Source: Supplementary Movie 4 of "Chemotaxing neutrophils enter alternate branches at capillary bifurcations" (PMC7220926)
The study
The authors film neutrophils moving through branching capillaries in mice and through branching microfluidic channels, and test what influences the path a cell takes at a bifurcation.

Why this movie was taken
It extends work on single bifurcations to a large group of cells in a network meant to mimic complex microvasculature. Human neutrophils from healthy donors, nuclei stained with Hoechst (shown blue) over a transmitted-light image, are in a PDMS device on glass at 37 °C. The network has 63 bifurcations (11 columns, 6 rows) of channels 5 × 5 µm in cross-section. The chemoattractant is fMLP (100 nM stock), with its reservoir at the top (labelled "Chemokine reservoir"); cells are loaded in the wide channel at the bottom. The movie shows an overview, then a zoom-in at one location. The overview has a clock (hr:min:sec, starting at 00:00:00) and a 100 µm scale bar. Frame interval is not given for this movie (30 s to 3 min across the study).

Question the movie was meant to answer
How does a large group of neutrophils distribute through a branching network, and which branch do successive cells take at a bifurcation?

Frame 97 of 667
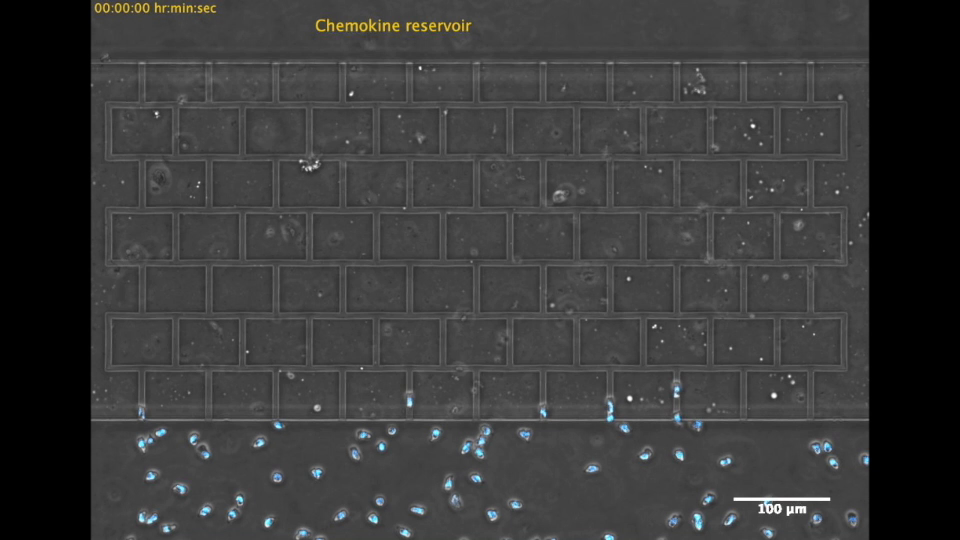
Human neutrophils are just starting to leave the loading channel and squeeze into a capillary-like network leading toward the fMLP source. From other work, neutrophils sense fMLP through formyl peptide receptors, mainly FPR1, whose Gi signalling biases actin assembly toward the side with more ligand, while myosin II contracts the rear. A resting neutrophil is wider than these 5 × 5 µm channels, so an entering cell must elongate, and its multilobed, deformable nucleus helps it fit. Such a cell probably fills most of the lumen, so it could hinder both fluid flow and fMLP diffusion behind it. That makes each bifurcation informative: with symmetric branches, the gradient alone offers little reason to prefer one side, but a cell already in one branch might change what the next cell senses.

At time zero, most Hoechst-stained cells are still scattered through the loading channel, many of them rounded or only slightly elongated. Five of the eleven entry channels already hold nuclear signal, in cells drawn out along the channel axis, and two of these appear to hold two cells in file. None has reached a first bifurcation, and the rest of the network is free of labelled cells, so no branch choice has yet been made in view.

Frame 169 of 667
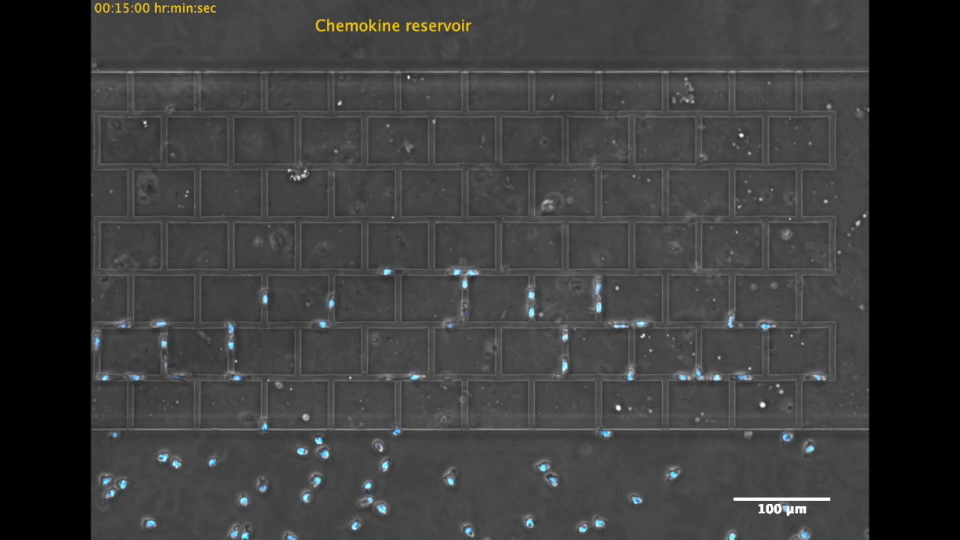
The neutrophils are climbing the network as a broad, persistent wave, turning sideways at each T-junction and then back toward the fMLP source. By 2:30 the first cells reach the first bifurcations, by about 10 min they occupy the second tier of cross-channels, and by 15 min the leaders are at the third. That is roughly 200 µm of path, or about 13 µm/min, so confinement and repeated turns do not stall them. The upper network remains free of labelled cells.

Successive cells split between branches, but not by one fixed rule. At one lateral-edge fork of the first tier, cells arriving a few minutes apart appear to alternate between arms. At another first-tier fork, the first two cells turn one way and the next three the other, and at the fork beside it two in a row take the same arm. A cell in one arm probably lowers fMLP delivery or raises hydraulic resistance there, favouring the other arm for its follower, but these repeats show that any such bias can be overridden. The entry channels are now nearly empty, so the first wave has largely moved inward, spread across most columns.

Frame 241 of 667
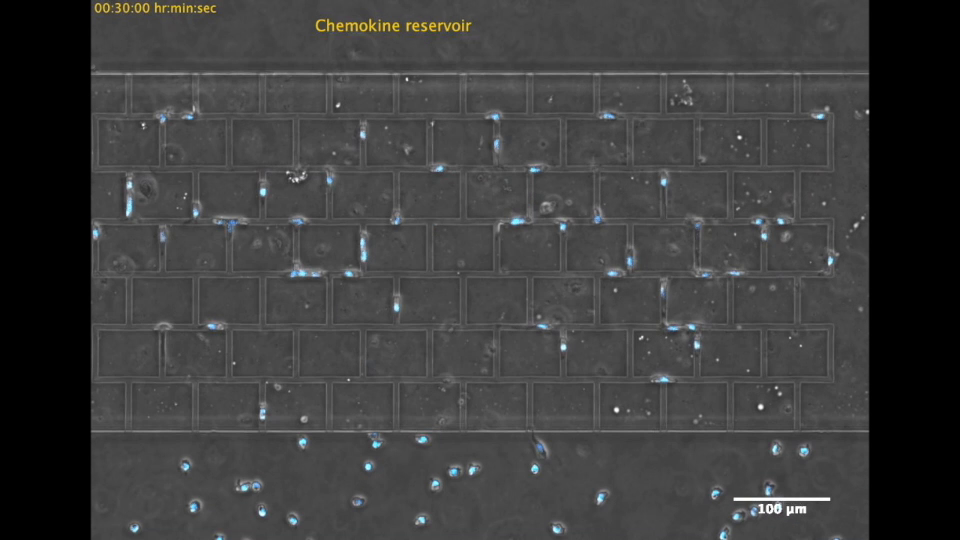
The neutrophils keep climbing at a steady pace, and the wave has stretched into a dispersed population. The leaders reach the fourth tier of cross-channels by 20 min, the fifth by 25 and the sixth, the last before the exit channels, by 30. That is about 5 min per tier, or roughly 17 µm/min, so six successive turns have not slowed the front. Slower cells and late entrants now trail behind, few enter from the loading channel, and the lowest tiers are emptying.

The cells remain spread across the full width rather than funnelling into one route. In this brick-like layout, arms from neighbouring junctions feed a shared stem, so streams split, merge and form short files that must divide again. At one fourth-tier junction, a cell appears to extend into both arms with its nucleus still at the fork, probably two actin-rich fronts competing until one retracts. Successive cells again lie in opposite arms at some junctions, which is consistent with alternation, but the repeats already seen in the first tier mean that such snapshots alone are weak evidence for it.

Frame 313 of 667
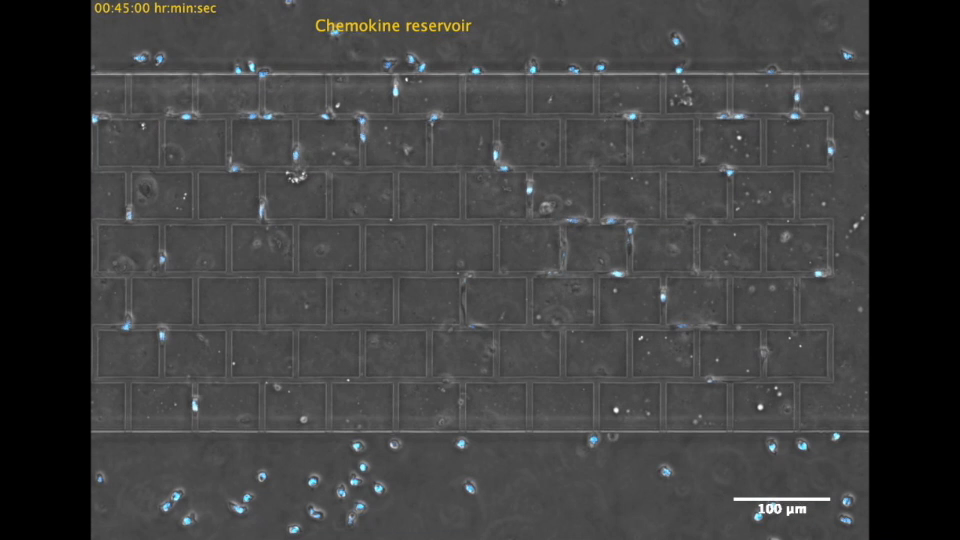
The first wave of neutrophils is now completing the network. The leaders enter the fMLP reservoir by 32:30, within about 2.5 min of reaching the last cross-channel, and by 45 min well over a dozen are there. They emerge at exits across the whole width, so repeated branching has dispersed the group rather than funnelling it into one preferred route. Many stay near the outlets, some rounded, others irregular. Leaving confinement probably removes the channel's guidance, and a more uniform, receptor-saturating fMLP level may weaken directional bias.

The lower tiers are largely cleared, with a trickle of stragglers, while many rounded cells remain in the loading channel. These may be less responsive, or the gradient they sense may have flattened. A few drawn-out cells in the middle and lower tiers show little or no Hoechst signal, so nuclei alone undercount occupancy.

In one mid-network stem, a follower apparently overtakes a slow neutrophil between about 31 and 33 min: their nuclei overlap, and the brighter, faster one comes out ahead. A cell therefore may not always seal its channel, so a predecessor probably obstructs fMLP or fluid only in part.

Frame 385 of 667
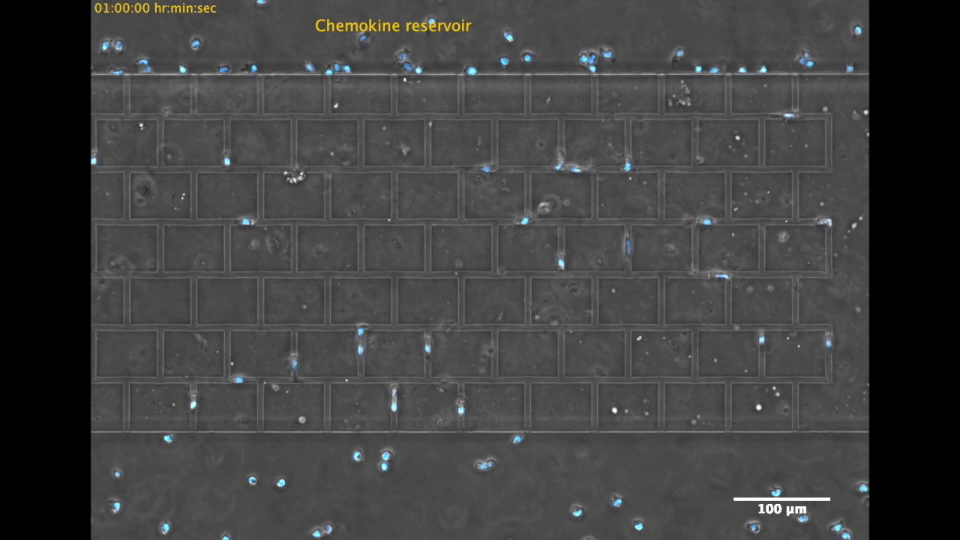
The neutrophils are still being recruited: as one group finishes the network, another enters. By 1:00:00 the top cross-channel is nearly clear and the reservoir population has roughly doubled, while from about 55 min new cells fill entry channels and spread through the lowest tiers. This weakens my earlier suggestion that cells left in the loading channel were unresponsive or lacked a gradient; many were probably just late to find or squeeze into an entrance.

The slow mid-network neutrophil that was overtaken is still in its stem, which it entered at about 27 min. It reaches the fork above at about 45 and again at 51 min, falls back each time, and by 1:00:00 has slipped about 19 µm down from its highest point. A cell that moves both ways is more likely poorly polarized, with weak traction, than simply wedged. Other cells pass through neighbouring stems, and one from below apparently turned away from the occupied side. That fits a local plug lowering fMLP or raising resistance, but a single turn could be chance. The wider network's redundant paths keep traffic moving.

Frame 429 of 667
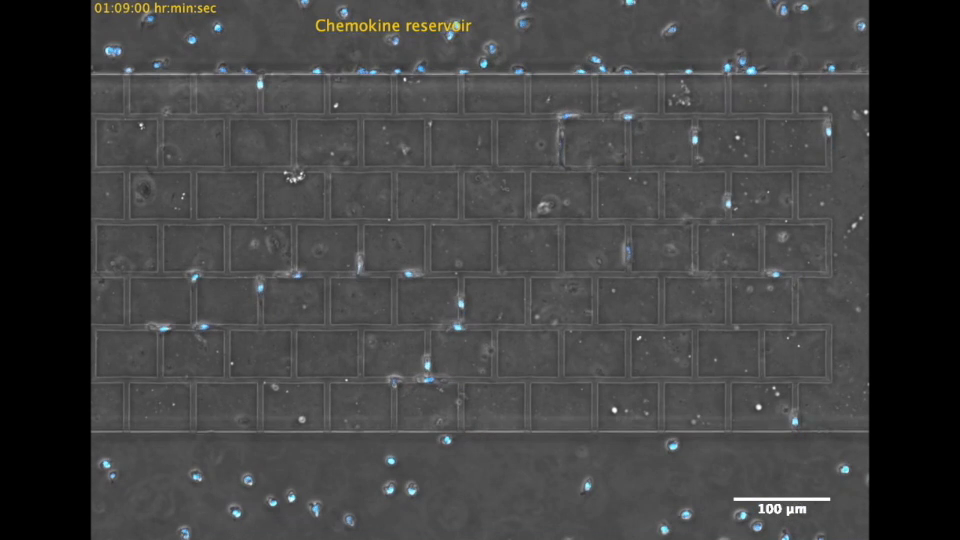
The second group of neutrophils is climbing at about the first wave's pace. Its fastest member, near one lateral edge, has gone from below the second cross-channel to beyond the fourth in 9 min, while most have reached the second or third. Entry has slackened again to a single newly occupied channel by 1:09, so recruitment comes in bursts.

This interval gives a clear case of branch splitting. Two nuclei in file in one stem at 1:04:30 reach the third cross-channel and lie in opposite arms by 1:07:30; judging by nuclear brightness, the leader turned one way and its follower the other. The leader probably obstructs its arm, reducing fMLP delivery or raising hydraulic resistance, though one pair cannot exclude chance.

The mid-network neutrophil has drifted further down the stem it has held for about 42 min. At the top of one entry channel, another slow, dim-nucleus cell also fails to leave. A brighter follower catches it within a minute, keeps climbing at roughly 20 µm/min, passes it at the fork and moves off along one arm, leaving the slow cell still at the junction at 1:09. A poorly motile cell therefore need not hold up those behind it, because the fork gives them room to pass.

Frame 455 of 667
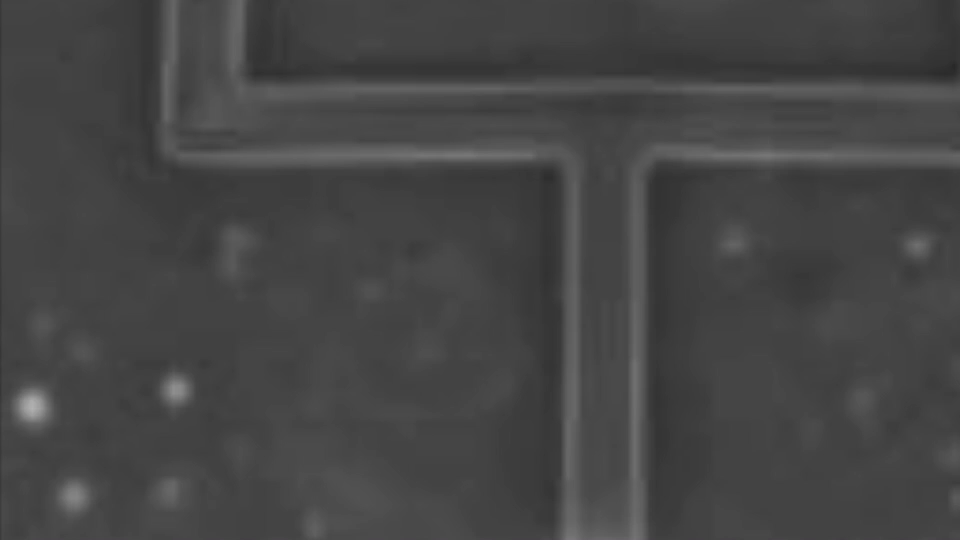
No neutrophil is yet in view: the movie leaves the whole network at 1:09 and turns to one first-tier bifurcation at its lateral edge, with no cell or Hoechst signal visible. The view carries no clock, but it appears to be the same edge fork starting again from 0:00, when the overview's first cell there was still low in the entry channel, just below this field. It therefore belongs to the first wave and is not an independent experiment. The empty junction gives a useful baseline, because the first cell to arrive should find neither arm obstructed by a neighbour in view.

The two arms look equal in width, but they are not equivalent beyond the fork. The outer arm turns up into an edge channel that no other junction feeds at this tier, whereas the inner arm continues toward a stem shared with the neighbouring junction. Cells arriving from that side could therefore alter fMLP delivery or hydraulic resistance in the inner arm. This close view should show each cell's front as well as its nucleus, which the overview resolves poorly.

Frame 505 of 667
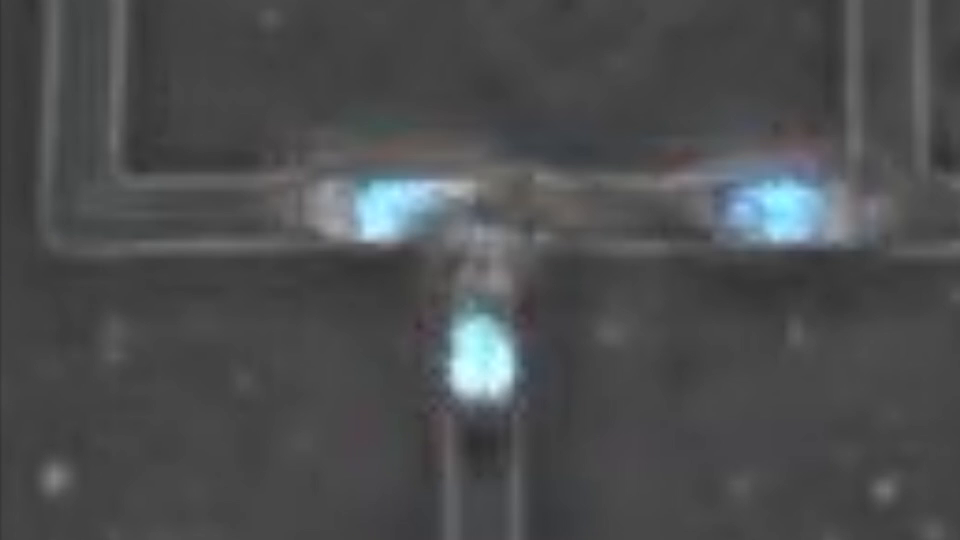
The neutrophils now divide this stream between the two arms. The first, meeting an unobstructed fork, widens its front into both arms, then commits to the outer one with its nucleus and rear following. The second reaches the fork while the first is still at the edge-channel corner. It too probes both sides, and its nucleus is drawn out across the junction before it turns inward, so two nuclear lobes need not mean two cells. The third arrives close behind, arches across the fork while the second is still in the inner arm, and turns outward.

Now the second cell is far along the inner arm, the third is just inside the outer arm, and a fourth waits in the stem with its front at the fork. The order so far is outer, inner, outer. Probably both fronts compete for a limited pool of actin regulators, and a predecessor plugging one arm lowers fMLP or raises resistance there, so the opposite front wins. Three choices cannot exclude chance.

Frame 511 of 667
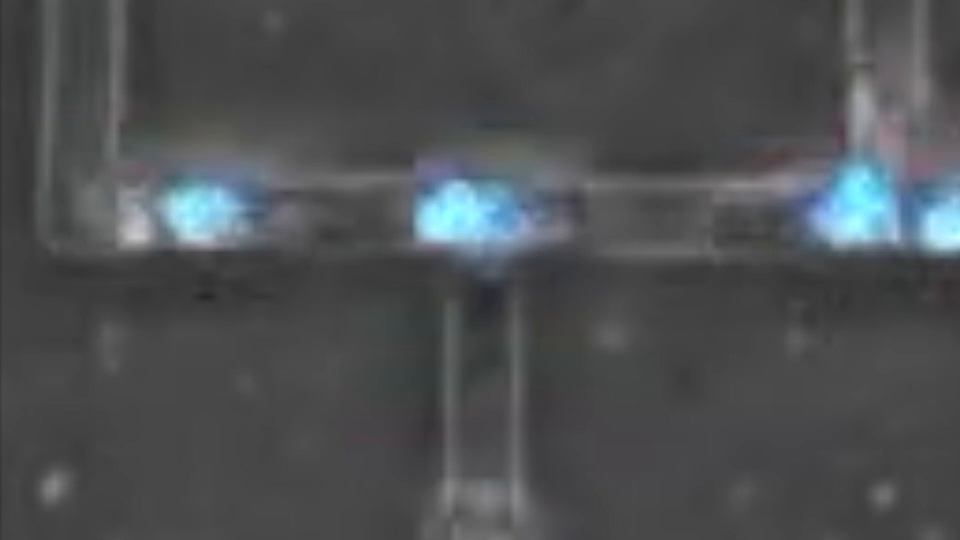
The fourth neutrophil has reached the fork but has not clearly committed. It first pushes a front toward the outer arm, close behind its predecessor. Now its nucleus spans the junction, with its bulk slightly toward the outer side, while the outer front is no longer distinct and cytoplasm extends into the inner arm. That suggests the outer front is losing, as alternation would predict, but the inner extension could also be a trailing rear.

Both arms still hold a predecessor. The third cell has moved along the outer arm to the edge-channel corner, confirming its outer choice, while the second is turning up into the shared stem. There it meets another nucleus, probably a neutrophil from the neighbouring junction, since a separated lobe is less likely. This merging traffic could slow clearance of the inner arm, so similar obstruction on both sides may leave the competing fronts nearly balanced. A fifth cell's front is now entering the stem below.

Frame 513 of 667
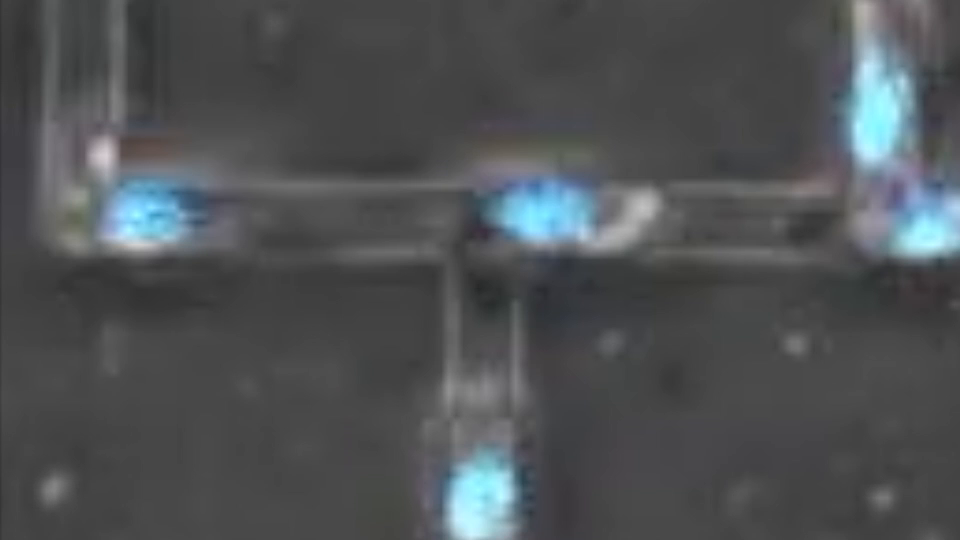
The fourth neutrophil has now chosen the inner arm. Its nucleus has moved from spanning the junction to lying just inside that arm, behind a distinct curved front, and nothing of it remains in the outer arm. The inner extension I was unsure about was therefore the winning front, not a trailing rear. Having briefly pushed outward, the cell effectively reversed, probably as actin assembly collapsed on that side and myosin II pulled the rear across.

The order now reads outer, inner, outer, inner. Meanwhile the third cell still fills the outer arm at the corner, its front only starting up the edge channel, whereas the second has climbed into the shared stem. Its departure probably restored some fMLP supply or lowered resistance in the inner arm, though the neighbouring neutrophil, now clearly a separate cell, waits at that stem's base. Random choice would give such strict alternation about one time in eight. The fifth cell, its nucleus now in the stem, offers the next test: alternation predicts outer.

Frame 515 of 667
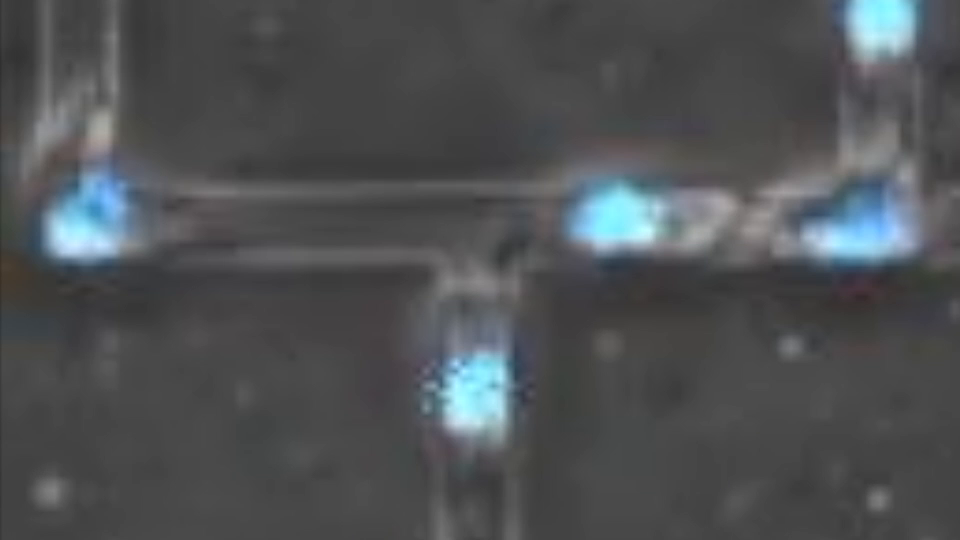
The fifth neutrophil is arriving at a fork where both arms hold a cell, but the inner one is now more crowded. Its nucleus has climbed the stem by more than a channel width and its front edge reaches the fork's mouth, with no branch clearly chosen yet.

The fourth cell is confirming its choice, its nucleus fully inside the inner arm and its front advancing. Ahead of it, the neighbouring junction's neutrophil has moved its nucleus into the shared stem's corner. Cytoplasm extends up that stem and also back into the inner arm, so it is probably testing two fronts of its own, and its protrusion nearly meets the fourth cell's front. Two cells in series should obstruct fMLP supply or flow more than one.

The third cell's nucleus is now turning into the edge channel behind its advancing front, leaving the near outer arm open. The outer arm therefore looks less obstructed, favouring the predicted outer turn.

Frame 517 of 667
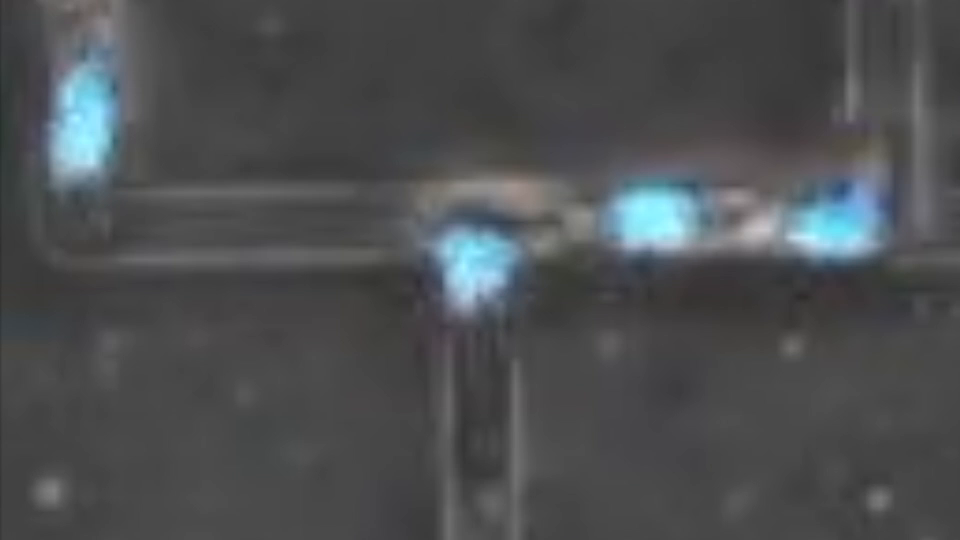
The fifth neutrophil has reached the fork and is probing it without yet committing. Its nucleus has risen about 11 µm to the mouth of the stem while its front spreads against the far wall, reaching further into the inner arm than the outer. That lean runs against the predicted outer turn, although some of the inner material may be the fourth cell's trailing rear, and the fourth cell's own reversal shows that an early front need not win.

Conditions now contrast strongly. The third cell has pulled its nucleus into the edge channel, so the outer arm is empty, with probably freer fMLP supply and lower resistance. In the inner arm, the fourth cell has advanced only about 4 µm, because the neighbouring neutrophil has withdrawn its extension from the shared stem and shifted its nucleus toward it. The two now meet nearly head-on, a local jam. If obstruction steers the choice, the fifth cell's outer front should strengthen; an inner turn would weaken that idea.

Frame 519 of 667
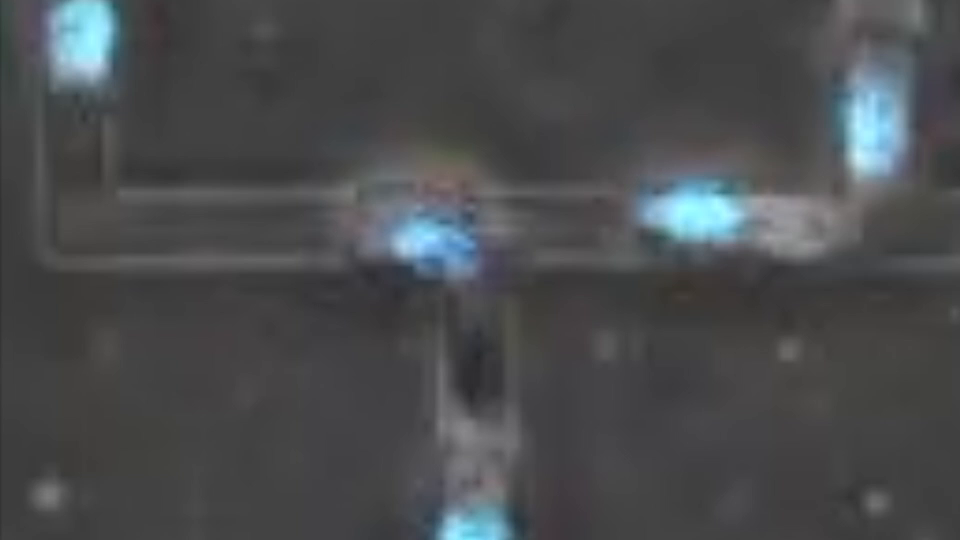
The fifth neutrophil is swinging toward the outer arm. Its nucleus has left the stem's mouth and lies at the fork, off-centre to the outer side behind a front that bulges that way, while the earlier inner lean has largely gone. As in the fourth cell, an early protrusion seems to have lost, probably as actin assembly strengthened on the side with freer fMLP supply or lower resistance. The cell has not fully left the junction; if it completes the turn, the order becomes outer, inner, outer, inner, outer, about one in sixteen by chance.

The jam I described was brief: the neighbouring neutrophil has turned into the shared stem, its nucleus about 9 µm higher. The fourth cell has followed only about 4 µm, its front now at the corner, so it still obstructs the inner arm, whereas the third has climbed further up the edge channel. A sixth cell's front is rising in the stem, and alternation predicts it will turn inward.

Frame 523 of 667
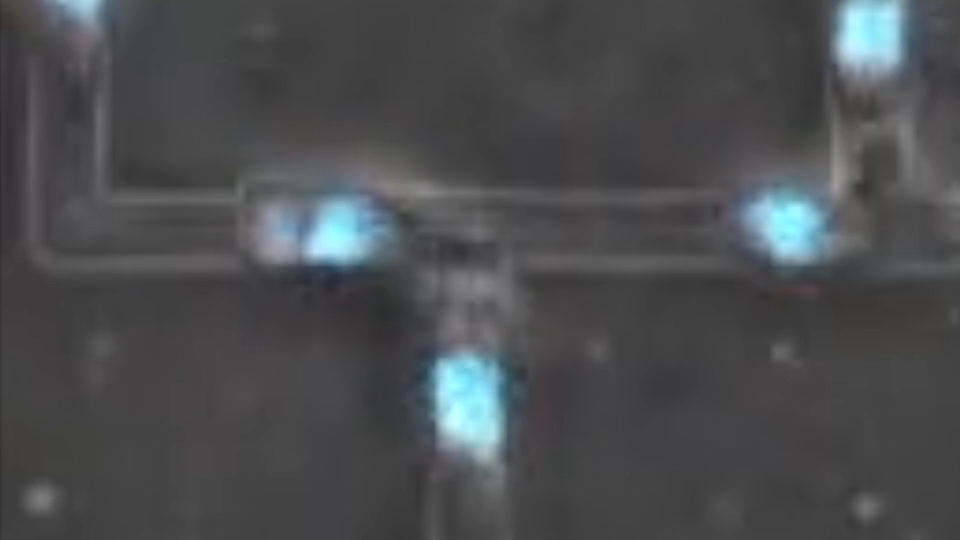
The fifth neutrophil has completed its outer turn: its nucleus has moved about 8 µm further into the outer arm, behind a compact front, and no inner extension remains. The outer front has therefore won, probably as actin assembly concentrated there while myosin II pulled the rear around. The order is now outer, inner, outer, inner, outer.

Both arms are clearing unevenly. The fourth cell's nucleus has also advanced about 9 µm, almost to the shared-stem corner, as the neighbouring neutrophil climbed a similar distance, so traffic is flowing again after the jam. The third has almost left view up the edge channel.

The sixth cell has risen about 12 µm, with its front at the mouth of the stem, but shows no choice yet. The fifth cell sits just inside the outer arm, whereas the inner arm is open near the fork. Both local obstruction and alternation therefore predict an inward turn.

